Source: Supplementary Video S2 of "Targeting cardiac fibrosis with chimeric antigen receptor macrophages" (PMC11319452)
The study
The authors equip macrophages with a chimeric antigen receptor (CAR-P) designed to direct them against cells carrying fibroblast activation protein (FAP), a surface protein of cardiac myofibroblasts. They test these macrophages on target cells in culture and in mice with drug-induced heart injury.

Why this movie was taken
It is one of two live-cell recordings of co-cultures, made to watch macrophages and target cells directly. Green: RAW264.7 mouse macrophages stably expressing CAR-P, which has an anti-FAP antibody fragment outside, a CD8 transmembrane domain, the Megf10 intracellular domain and a GFP tag. Red: human HEK293T target cells expressing FAP together with mCherry-CaaX, an mCherry directed to the cell membrane; red also serves as a proxy for FAP expression. Single panel with both colours overlaid, 56 frames. The frame interval and total duration are not stated and no clock is printed. The scale bar has no printed value; the matching figure panels use 25 µm, so it is probably 25 µm.

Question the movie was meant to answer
How do the green macrophages and the red target cells behave towards each other over time, and where does the red signal go?

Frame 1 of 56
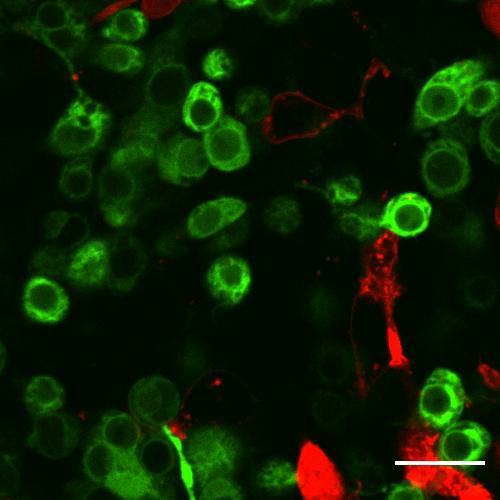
Two cell types share this dish. The RAW264.7 macrophages carry CAR-P, whose outer antibody fragment should bind FAP on the HEK293T targets. In other CAR-P macrophages, the Megf10 tail carries an activation motif phosphorylated by Src-family kinases (PMC6008046), which probably recruits Syk, as shown there for related tails; actin then pushes membrane around the target. A macrophage may swallow a whole cell or nibble off pieces (trogocytosis); either cargo would end up in acidifying phagosomes, where mCherry resists acid quenching and proteolysis fairly well (PMC3931630) and so can report uptake. The movie tests whether contact leads to such transfer.

The co-culture is already in contact. Most macrophages are rounded, with CAR-P-GFP in a reticular pattern around a dark nucleus, so much of the receptor is probably in the secretory pathway as well as at the surface. The targets vary: one shows mCherry-CaaX as a thin membrane outline with a trailing process, while others are brightly filled, probably from strong expression. One strongly expressing macrophage abuts the top of an elongated, ragged target and has tiny mCherry specks at its far rim, suggesting earlier uptake, though surface-bound fragments are possible. Near the bottom, a thin GFP-bright process touches a clump of mCherry beside a very faint target outline. No target is clearly inside a macrophage yet.

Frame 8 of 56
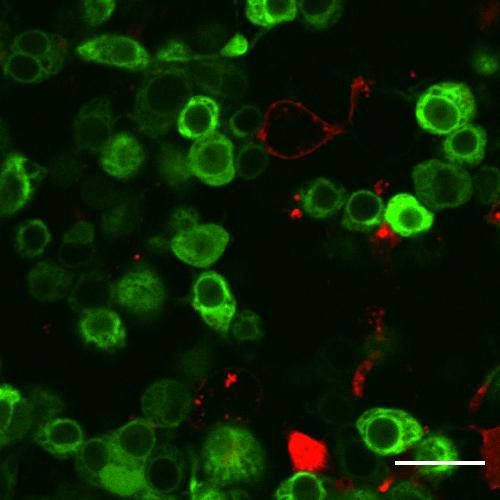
Macrophages keep crawling and probing, and the target they have held longest thins and loses much of its outline in this plane. The strongly CAR-P-expressing macrophage stays attached to this elongated target throughout, and carries a small mCherry speck within its own cytoplasm on the side away from it, probably a fragment taken up before recording. Late in the interval only a compact mCherry clump remains at the contact, with a broken string of membrane pieces further off. Retraction or a shift out of the focal plane could explain this as well as pulling or nibbling through CAR-P–FAP binding, so it cannot be read as disintegration. Two neighbouring macrophages settle beside it, with mCherry clumps at their edges, not clearly inside.

Near the bottom, a large mCherry body appears at the margin of a broad macrophage, moves over its centre, then fades to a faint patch. This could be engulfment, but the fading is more likely passage through focus than digestion, as mCherry resists degradation.

The brightly filled target nearby contracts into a compact body. In contrast, the thinly outlined target rounds up but keeps its membrane despite adjacent macrophages, so contact alone does not guarantee rapid destruction.

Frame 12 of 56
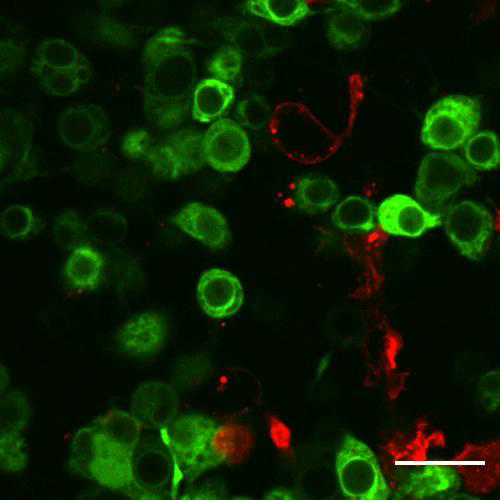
The long-held target is alive-looking and intact, because its mCherry-CaaX membrane returns as a nearly continuous outline running down from the strongly CAR-P-expressing macrophage, then becomes ruffled and folded, with a dense patch along one side. A cell that can rebuild its outline within two frames was probably retracting or moving through focus, not being dismantled. The macrophage keeps its grip on one end, perhaps through CAR-P–FAP binding, but no large piece is seen passing inside.

The brightly filled target also stays motile: it stretches toward the faintly outlined cell, then shortens again. The thinly outlined target keeps an intact membrane and thickens its process while a neighbouring macrophage separates from it, so some contacts do not last.

At the broad lower macrophage, a large mCherry body reappears at the margin, partly overlapping the CAR-P signal. If it is the same body, its earlier fading was not digestion; whether it is enclosed or merely attached remains unclear. The small clumps beside the central macrophage likewise remain at its edge.

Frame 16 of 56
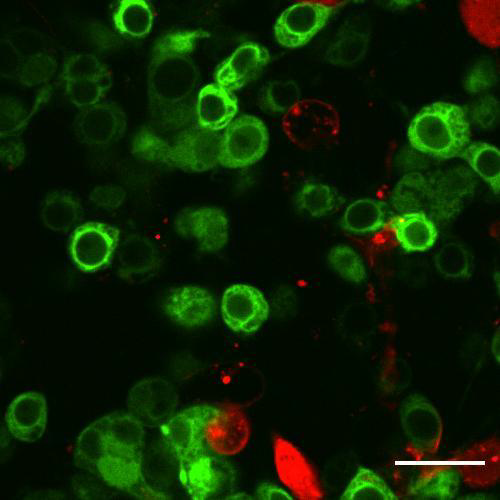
The macrophages are now engaging target membrane more closely, while free target cells keep reshaping. The macrophage gripping the long-held target pulls in its own extension and rounds up as mCherry-CaaX comes to overlap its edge. At the same time, the target's strand thins into dim pieces. This fits nibbling through CAR-P–FAP binding, but overlying membrane or loss of focus could look the same.

A second macrophage moves against another ragged target near the bottom, and a curved band of mCherry forms along its flank, bright at first and then thinner. Target membrane is therefore moulded to the macrophage surface, though nothing yet shows a closed phagosome.

The broad lower macrophage shows two nucleus-like compartments in frames 13–15, each dimmer than the CAR-P-rich cytoplasm around it, so it may already be binucleate before any cup is visible. The body beside it gains an mCherry rim and is about cell-sized, so it is probably a rounded whole target, still only partly overlapped and without CAR-P signal along its outer side. The thinly outlined target loses its process and becomes spherical with internal puncta, perhaps endosomes, without a macrophage enclosing it. The brightly filled target instead spreads into a large spindle.

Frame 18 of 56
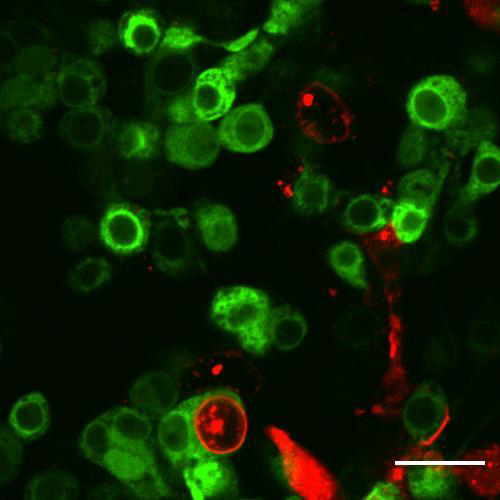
The broad lower macrophage now appears to be engulfing a whole target, although part of the uptake may have happened out of view. Within a single frame the target's mCherry-CaaX membrane turns from a blurred body into a sharp, complete ring, about 15 µm across if the scale bar is 25 µm, so the cell has moved into focus and the start of wrapping cannot be timed. CAR-P-positive cytoplasm then lies over the top as a clear layer, beside the macrophage's own nucleus; down the far side only a faint line hugs the ring. This is the geometry expected when FAP-bound CAR-P drives actin-based membrane around a target, with the Megf10 tail probably signalling. A single optical plane cannot prove that the cup has sealed. The intact ring and retained internal mCherry clump suggest little digestion so far; whether the target was alive when taken up is unknown.

The long-held target's strand regains brightness and continuity, so its earlier dimming was probably focus or shape change rather than loss to nibbling. The mCherry band on the second macrophage's flank persists without wrapping further. The thinly outlined target briefly pushes out a bright protrusion, then becomes oval, still free of any enclosing macrophage.

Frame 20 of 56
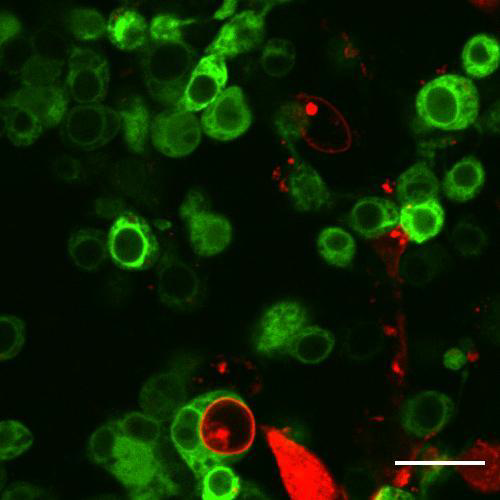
The lower macrophage keeps hold of its target without visibly breaking it down. The mCherry-CaaX ring remains round and continuous, with CAR-P-positive cytoplasm over its top and the macrophage nucleus pressed to one side, while the mCherry clump inside shifts toward the lower part. This fits a recently formed, little-processed phagosome, although the rim on the outer side is too thin to show that it has closed.

By contrast, the macrophage near the ragged target loses its curved mCherry band within one frame and rounds up with no matching mCherry inside. That contact probably released or left the focal plane; it did not visibly progress to engulfment.

The thinly outlined target becomes smoother as most of its puncta leave the plane, and a weakly CAR-P-positive macrophage now overlaps the side holding its dense mCherry body. Below it, another macrophage stretches toward this contact, with mCherry clumps still along its flank. The long-held target thins into a beaded strand again, a change that has already reversed once.

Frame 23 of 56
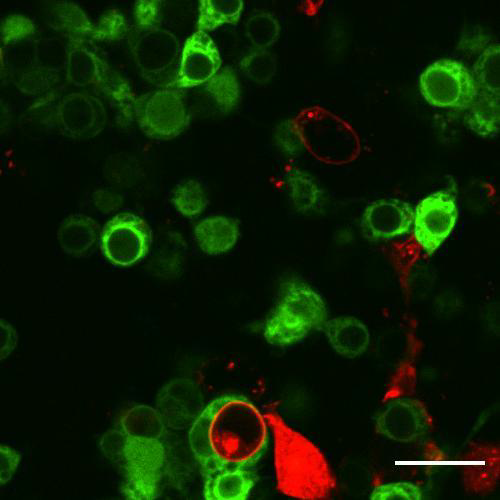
The lower macrophage now surrounds its target more completely. A CAR-P-positive rim can be followed down the outer side of the mCherry-CaaX ring, which supports engulfment over simple attachment, though closure above and below this plane is untested. The ring stays smooth and the clump stays inside, so breakdown is still not evident. The brightly filled target broadens and its tip reaches this macrophage, without being wrapped. In the macrophage cluster alongside, a round compartment gains a faint mCherry rim and interior, possibly a second ingested body or one coming into focus.

The long-held target shifts its bulk away from its gripped end. Dense membrane gathers partway down the strand, then broadens against the lower macrophage, while the strongly CAR-P-expressing macrophage elongates into a point along the gripped end. This looks like a target under tension, still uneaten. mCherry reappears along the lower macrophage's flank, so my suggested release was more likely a focus change.

The thinly outlined target stays intact; its dense body gives way to small puncta and the macrophage merely abuts it.

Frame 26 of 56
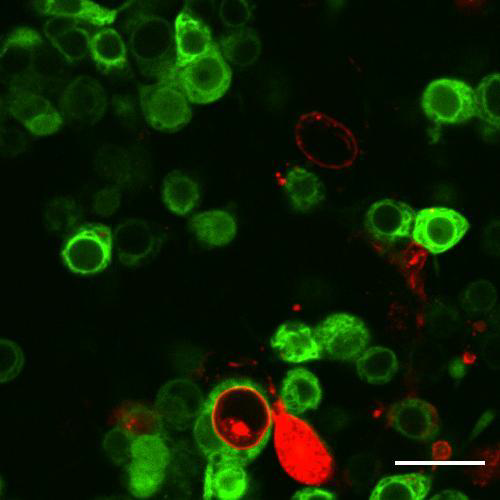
Engulfment still progresses at only one site, while other macrophages make looser or shorter contacts. The lower macrophage keeps its CAR-P-positive rim around the target, whose mCherry-CaaX ring stays smooth. The clump inside loosens into a patchier mass, possibly rearranging membrane, but the intact ring argues against advanced digestion.

A new macrophage comes into the plane beside the brightly filled target and presses against its tip as that target draws into a teardrop. The contact could be CAR-P–FAP binding or simple collision; no cup forms.

The long-held target loses its lower bulk from view. Its gripped end briefly spreads under the two upper macrophages, then refolds, so the cell is probably retracting or shifting focus again. The lower contact macrophage retains only thin mCherry patches along its margins.

The thinly outlined target stays whole as its neighbouring macrophage disappears from the plane. In the lower cluster, the suspected second ingested body becomes a diffuse mCherry patch extending beyond its compartment, so overlying target material is now at least as likely.

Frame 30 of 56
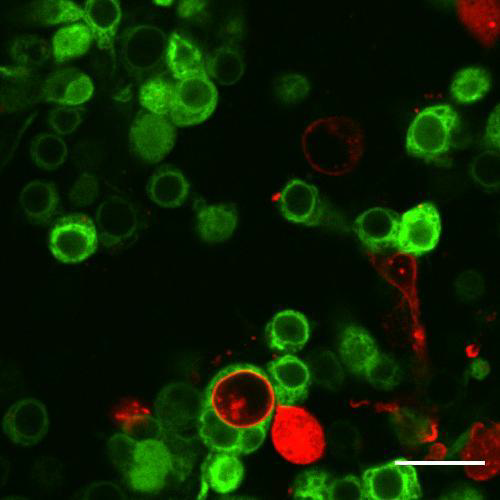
The long-held target is holding together under sustained contact rather than being eaten. Beneath the two upper macrophages, its folded membrane opens into a broad fan, then narrows to a triangular body with an mCherry-CaaX outline and a few internal puncta, probably endosomes. Its tail drops from view and returns, tipped by a dense patch. This fits a living, adherent cell anchored at the macrophage contact, with CAR-P–FAP binding a plausible tether; no cup forms around it.

The lower macrophage keeps its engulfed target in a smooth ring, while the clump inside becomes more granular. Two compartments again show in its cytoplasm, below the ring, like the pair seen before the cup was visible, so two nuclei are more likely than a vacuole made by this meal. The brightly filled neighbour withdraws its tip and rounds into an egg shape, still touching macrophages but not enclosed. In the lower cluster, the diffuse mCherry patch resolves into granules above the compartment, which favours a separate target over an ingested body.

The thinly outlined target rounds up and dims, without a macrophage against it. The macrophage below it extends a faint process toward the upper pair and still carries mCherry only at its edge, consistent with attached fragments.

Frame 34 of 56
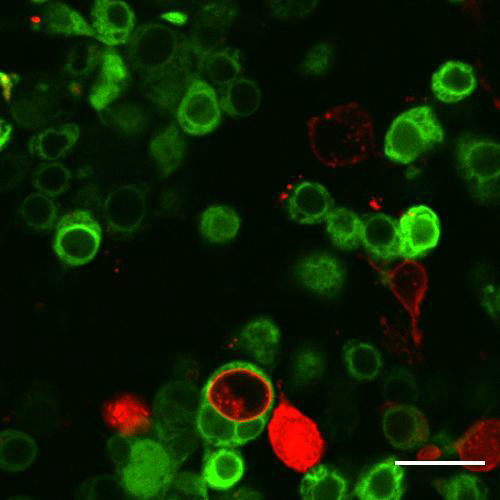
The lower macrophage is keeping its meal as a stable compartment, while nearby contacts form and loosen. The engulfed target's mCherry-CaaX ring stays continuous, flattening slightly against the macrophage. The clump inside gathers into larger lumps, then appears as scattered granules; reorganising internal membranes or a shifted focal plane could explain this, and neither demonstrates digestion. The two compartments persist side by side, equally bright in residual CAR-P signal and much brighter than the target's interior, which fits two nuclei better than a fluid vacuole.

In the lower cluster, the suspected second meal proves to be a separate target: a rounded, granular mCherry body about 10 µm across comes into the plane beside a weakly CAR-P-positive cell, touching it without a rim around it.

The brightly filled target pushes a pointed tip between the loaded macrophage and its neighbour. As that neighbour shifts away and fades from the plane, the tip is left with a thin beaded strand, perhaps a stretched adhesion or a protrusion of its own.

The long-held target becomes a smoother teardrop with a shorter tail, still attached as a third macrophage joins the row above it. Small mCherry clumps appear beside that row, possibly shed or nibbled membrane, but not clearly internalised. The isolated thinly outlined target turns irregular and more punctate without macrophage contact, so that change need not reflect attack.

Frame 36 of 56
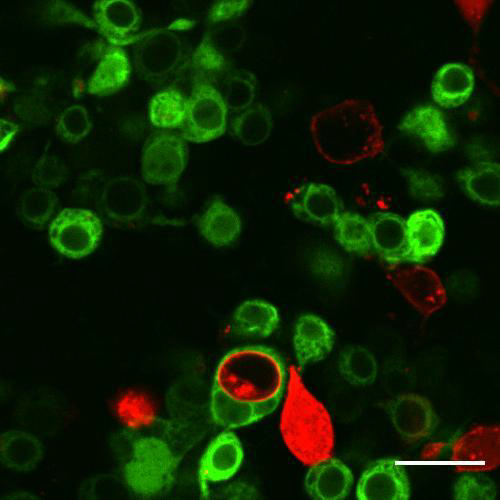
The lower macrophage now carries its engulfed target as cargo. Macrophage, mCherry-CaaX ring and the two dark compartments all shift together toward the macrophage above, while cells farther away do not share this motion. That supports internalisation over loose attachment, although adjoining cells move too and adhesion could contribute. The ring stays unbroken and closely lined by CAR-P signal, as expected for target membrane pressed against a phagosome membrane. The scattered granules inside gather into lumps again, so their dispersal was reversible and not evidence of digestion.

The brightly filled target lengthens into a teardrop, and its tip meets a macrophage that has come into focus. The macrophage narrows toward that tip, but no cup forms.

The long-held target loses its tail from view and swings into a broader, angular body with brighter internal puncta, still tethered to the macrophage row. The thinly outlined target pushes a short bulge toward a nearby macrophage, then becomes angular without being wrapped, so both remain shape-changing and uneaten.

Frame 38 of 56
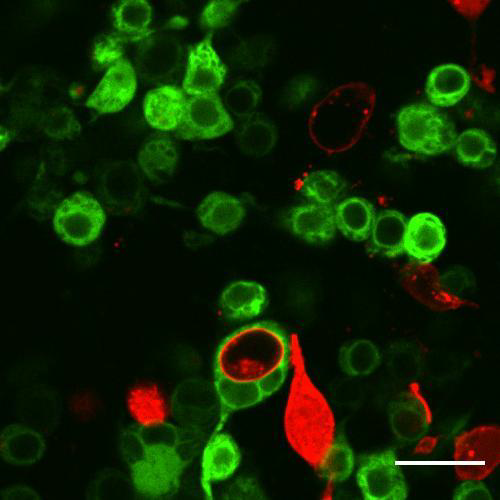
The loaded macrophage crawls away from the macrophage beneath it and carries its engulfed target along. Its trailing end draws out into a CAR-P-positive strand while the lower cell stays nearly in place, probably a stretched adhesion or retracting tail. The mCherry-CaaX ring tilts with the macrophage but stays unbroken, which strengthens the case for internalisation. The lumps inside separate, then merge into a softer mass, again without evidence of digestion. The two dark compartments are now sharply divided by CAR-P-positive cytoplasm, still compatible with two nuclei.

The brightly filled target extends a narrow process along this macrophage's flank, and another macrophage overlaps its base; neither wraps it. Near the ragged target, mCherry gathers into a crescent on a macrophage's flank, then thins into a band with a bulbous end, resembling the earlier moulding without enclosure.

The long-held target narrows and pushes out a pointed process while its other end stays under the macrophage row. The thinly outlined target smooths into an oval, still unengulfed.

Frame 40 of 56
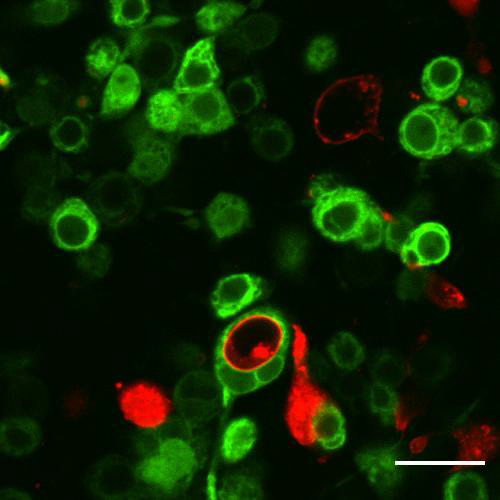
The macrophage row is reorganising around the long-held target, whose contact partly drops from view. A much larger macrophage comes into focus within the row as the smaller cells beside it dim. The target's mCherry-CaaX body shows a gap from the row and shrinks to a compact profile, while the strongly CAR-P-expressing macrophage forms a small round compartment on the side facing it, with an mCherry patch just beneath. That patch keeps the contact site marked, so a link lying above or below the plane is at least as likely as release; it is not clearly inside, so nibbling is unproven.

The macrophage at the base of the brightly filled target climbs along its flank and settles into it. The target narrows, its neck pinches and its lower tail leaves the plane; this is closer contact, without a cup around it.

In the lower cluster, the separate target fills in with strong mCherry-CaaX and rounds out without being wrapped. The loaded macrophage's trailing strand thins and is now separated from the cell beneath, fitting a retracting tail. Its engulfed target keeps an intact ring as the internal material condenses into one lump, again not proof of digestion. The thinly outlined target, untouched, grows a pointed corner.

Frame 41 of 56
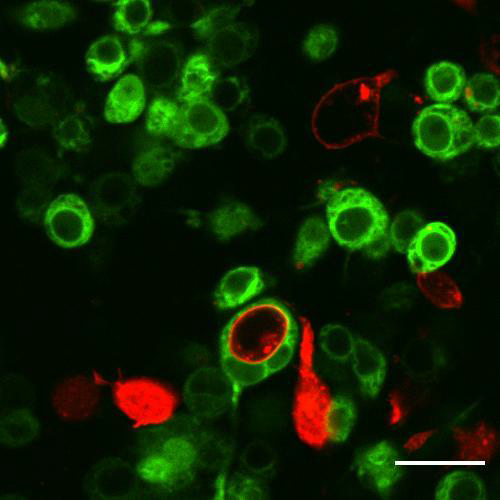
The long-held target is against its macrophage, its mCherry-CaaX membrane meeting the strongly CAR-P-expressing cell as a smooth oval where the small compartment sat. That compartment is now smaller, with mCherry only at its edge, so a swallowed fragment is less likely than a persistent contact that went briefly out of focus.

The separate target in the lower cluster now looks alive and spreading: its brightly filled body broadens by about a third within one frame, lengthens, and pushes out short protrusions at its edges. It touches the weakly CAR-P-positive cells beside it, yet no cup forms, and a second, dimmer target lies next to it.

Near the ragged target, a macrophage appears to move off and leave a compact mCherry crescent behind, as if that contact ended without uptake. Receptor engagement there, if any, was not enough to complete a cup.

The loaded macrophage keeps its engulfed target in an unbroken ring while the single lump breaks into granules and a soft patch, another reversible rearrangement. The brightly filled target beside it still has a macrophage at its base, without wrapping. The thinly outlined target extends a membrane protrusion and its dense internal body returns, consistent with a live, motile cell.

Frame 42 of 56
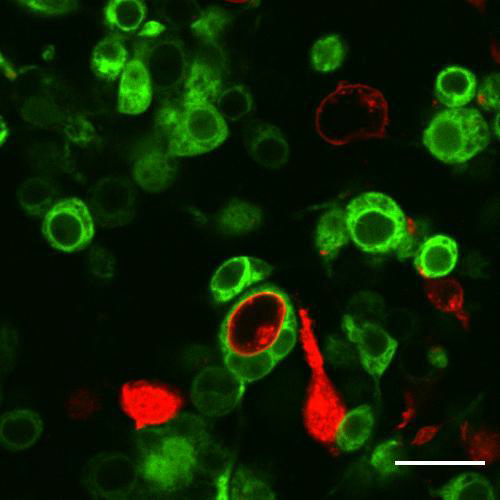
The long-held target pushes membrane up into the crowded macrophage row while staying alive-looking and tethered. mCherry-CaaX overlaps the gripping macrophage's margin where the small compartment sat, and another patch lies further up at the edge of the large macrophage, while the target rounds up with brighter puncta and a new process on its far side. A target process caught between cells fits best; trogocytosis through CAR-P–FAP binding is possible, but no enclosed bite is seen. In the same row, an mCherry speck travels with its macrophage as that cell shifts, so it is firmly attached or internalised rather than loose debris.

The loaded macrophage edges further from the cell beneath as its trailing strand shortens, fitting tail retraction. Its engulfed target keeps an unbroken ring, and the granules partly regather.

The brightly filled target stretches further, while the macrophage at its base now abuts it with a clear boundary and no cup. A free macrophage nearby becomes angular and tailed, probably crawling. The thinly outlined target retracts its protrusion, still untouched.

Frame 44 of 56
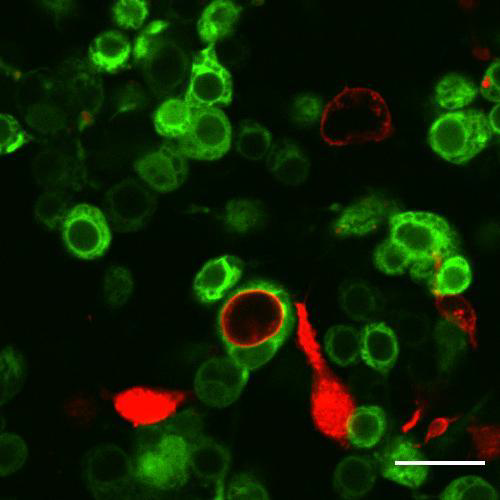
The long-held target now has a strand of membrane wedged between two macrophages. mCherry-CaaX runs from the target up between the strongly CAR-P-expressing cell and the large macrophage beside it, linking patches that looked separate, so this is probably a trapped process rather than ingested pieces. Sustained CAR-P–FAP adhesion could hold it there; small-scale nibbling remains possible.

The loaded macrophage keeps its engulfed target behind an unbroken ring, which becomes rounder. The internal lump shrinks to a speck and then a faint haze, while one of the two dark compartments also disappears. Their loss together suggests that the cell turned or shifted in focus, not sudden digestion.

The free crawling macrophage retracts its tail and rounds up. The brightly filled target sends fine, probably filopodial, projections from its tip, still unwrapped. A macrophage moves beside the thinly outlined target, which flattens along its opposite-facing lower side but stays intact.

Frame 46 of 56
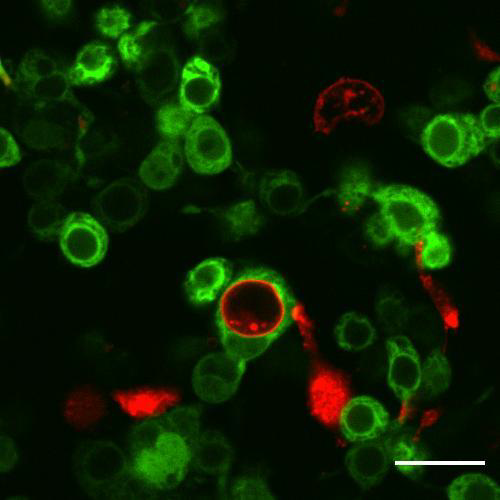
The long-held target is being stretched, which strengthens the case for a real tether. As the macrophage row moves away, its body draws into a strand still wedged between the two gripping macrophages, while mCherry-CaaX gathers in a dense patch at the far end, with a fine thread beyond. CAR-P–FAP adhesion could bear this tension, but the target's own grip on the dish is probably needed too. The speckled macrophage in the row keeps its mCherry puncta as it moves, as expected for ingested or firmly attached fragments.

The engulfed target keeps an unbroken ring, and its granules reappear, so their earlier fading was not digestion. The brightly filled target's tip, now bulbous, touches the loaded macrophage's flank while its neck dims; no cup forms. Near the ragged target, a macrophage elongates and meets a strand of mCherry.

The thinly outlined target folds into a crescent after its neighbouring macrophage leaves the plane, so no visible attacker explains the indentation.

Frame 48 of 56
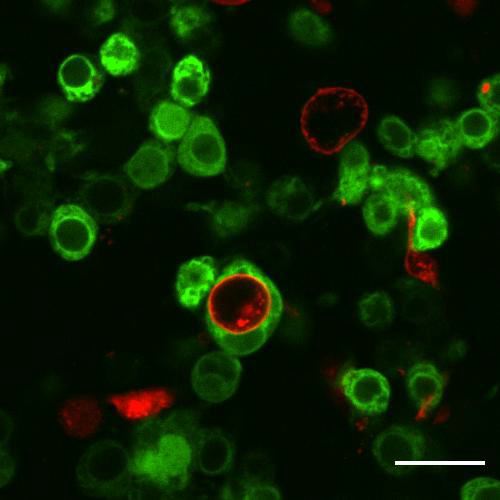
The long-held target's free end gives way while its macrophage end holds, the best evidence so far that the tether is real. Its far tip first splays into fine, probably retraction, fibres, then the body recoils toward the macrophages and shortens, leaving a smooth mCherry-CaaX neck wedged between the gripping pair. Loss of adhesion to the dish, against persistent CAR-P–FAP binding, would explain this; the target remains outside.

The brightly filled target fades stepwise to a haze, neck and body together. No neighbouring macrophage gains matching mCherry, so it probably left the plane rather than being eaten.

The thinly outlined target springs back from a crescent to a full oval, so its indentation was reversible. The speckled macrophage now stretches up to touch it, without forming a cup.

The engulfed target's ring remains unbroken as its granules spread. In a macrophage at the far right edge, a compact mCherry body brightens amid CAR-P signal, possibly a small ingested fragment. Near the ragged target, an mCherry band overlaps a macrophage's lower margin, uptake unproven.

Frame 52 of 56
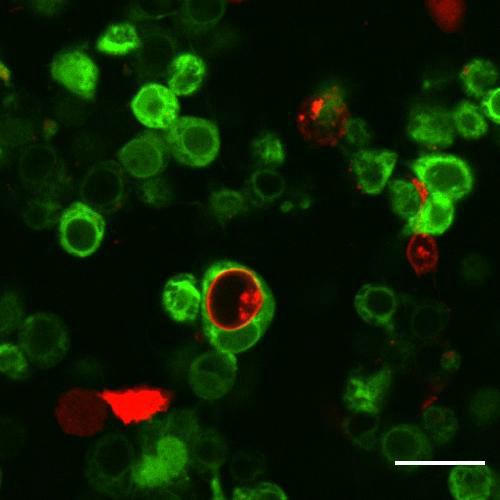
A macrophage is now engaging the thinly outlined target, the first close overlap that visibly coincides with a change in this cell. CAR-P-positive cytoplasm first overlaps the target's lower margin, then reaches up across one side as a column and thins to a strand behind; by the end it lies over the upper part. Meanwhile the clean mCherry-CaaX outline gives way to a smaller, mottled body with dense clumps. CAR-P–FAP-driven spreading over the target, with membrane being gathered or nibbled, would fit, but a plane grazing the cell's top could look similar. No closed cup is visible.

The long-held target rounds up while its neck stays wedged between the gripping macrophages. mCherry collects inside the wedge and CAR-P signal crosses the neck, so the neck may be pinching, though severing is unproven.

A brightly filled target briefly reappears beside a macrophage before vanishing again, supporting focus loss over ingestion if it is the one that faded. The engulfed target's ring becomes oval but stays unbroken.

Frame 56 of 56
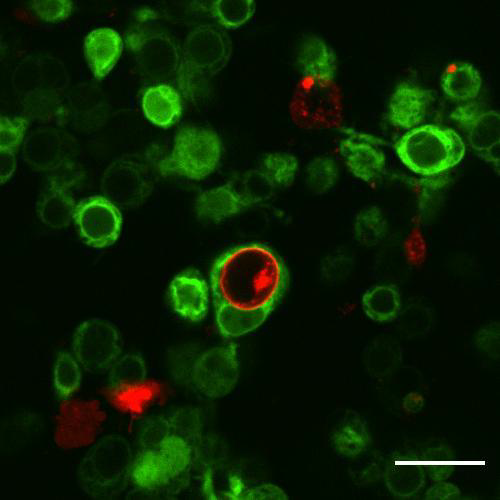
The co-culture ends with one convincing whole-cell engulfment and several contacts that remain adhesive. The long-held target's neck draws out between the gripping macrophages, dims, then breaks into mCherry specks while its body shrinks to a small diamond. Tension against a CAR-P–FAP tether could be severing it and leaving fragments with the macrophages, but those cells blur too, so focus loss may hide an intact link.

The thinly outlined target regains a nearly complete mCherry-CaaX outline as the overlapping macrophage fades, so my gathering or nibbling reading is weakened. By the end a macrophage abuts its top, beside the dense mCherry clump, without a cup.

In the upper-right macrophage, an mCherry body stays with the cell but lies right at its margin, with little CAR-P signal outside it until the last frame, so firm attachment is as possible as ingestion. Near the bottom, a small CAR-P-positive sphere of about 5–6 µm carries mCherry over one side; it may be a macrophage fragment or cell tip holding target material. The spread target in the lower cluster shrinks in the plane, still unwrapped.

The engulfed target's ring rounds up unbroken and its granules regather. Target signal has thus entered a macrophage mainly as a whole, membrane-bounded body, with no clear degradation.

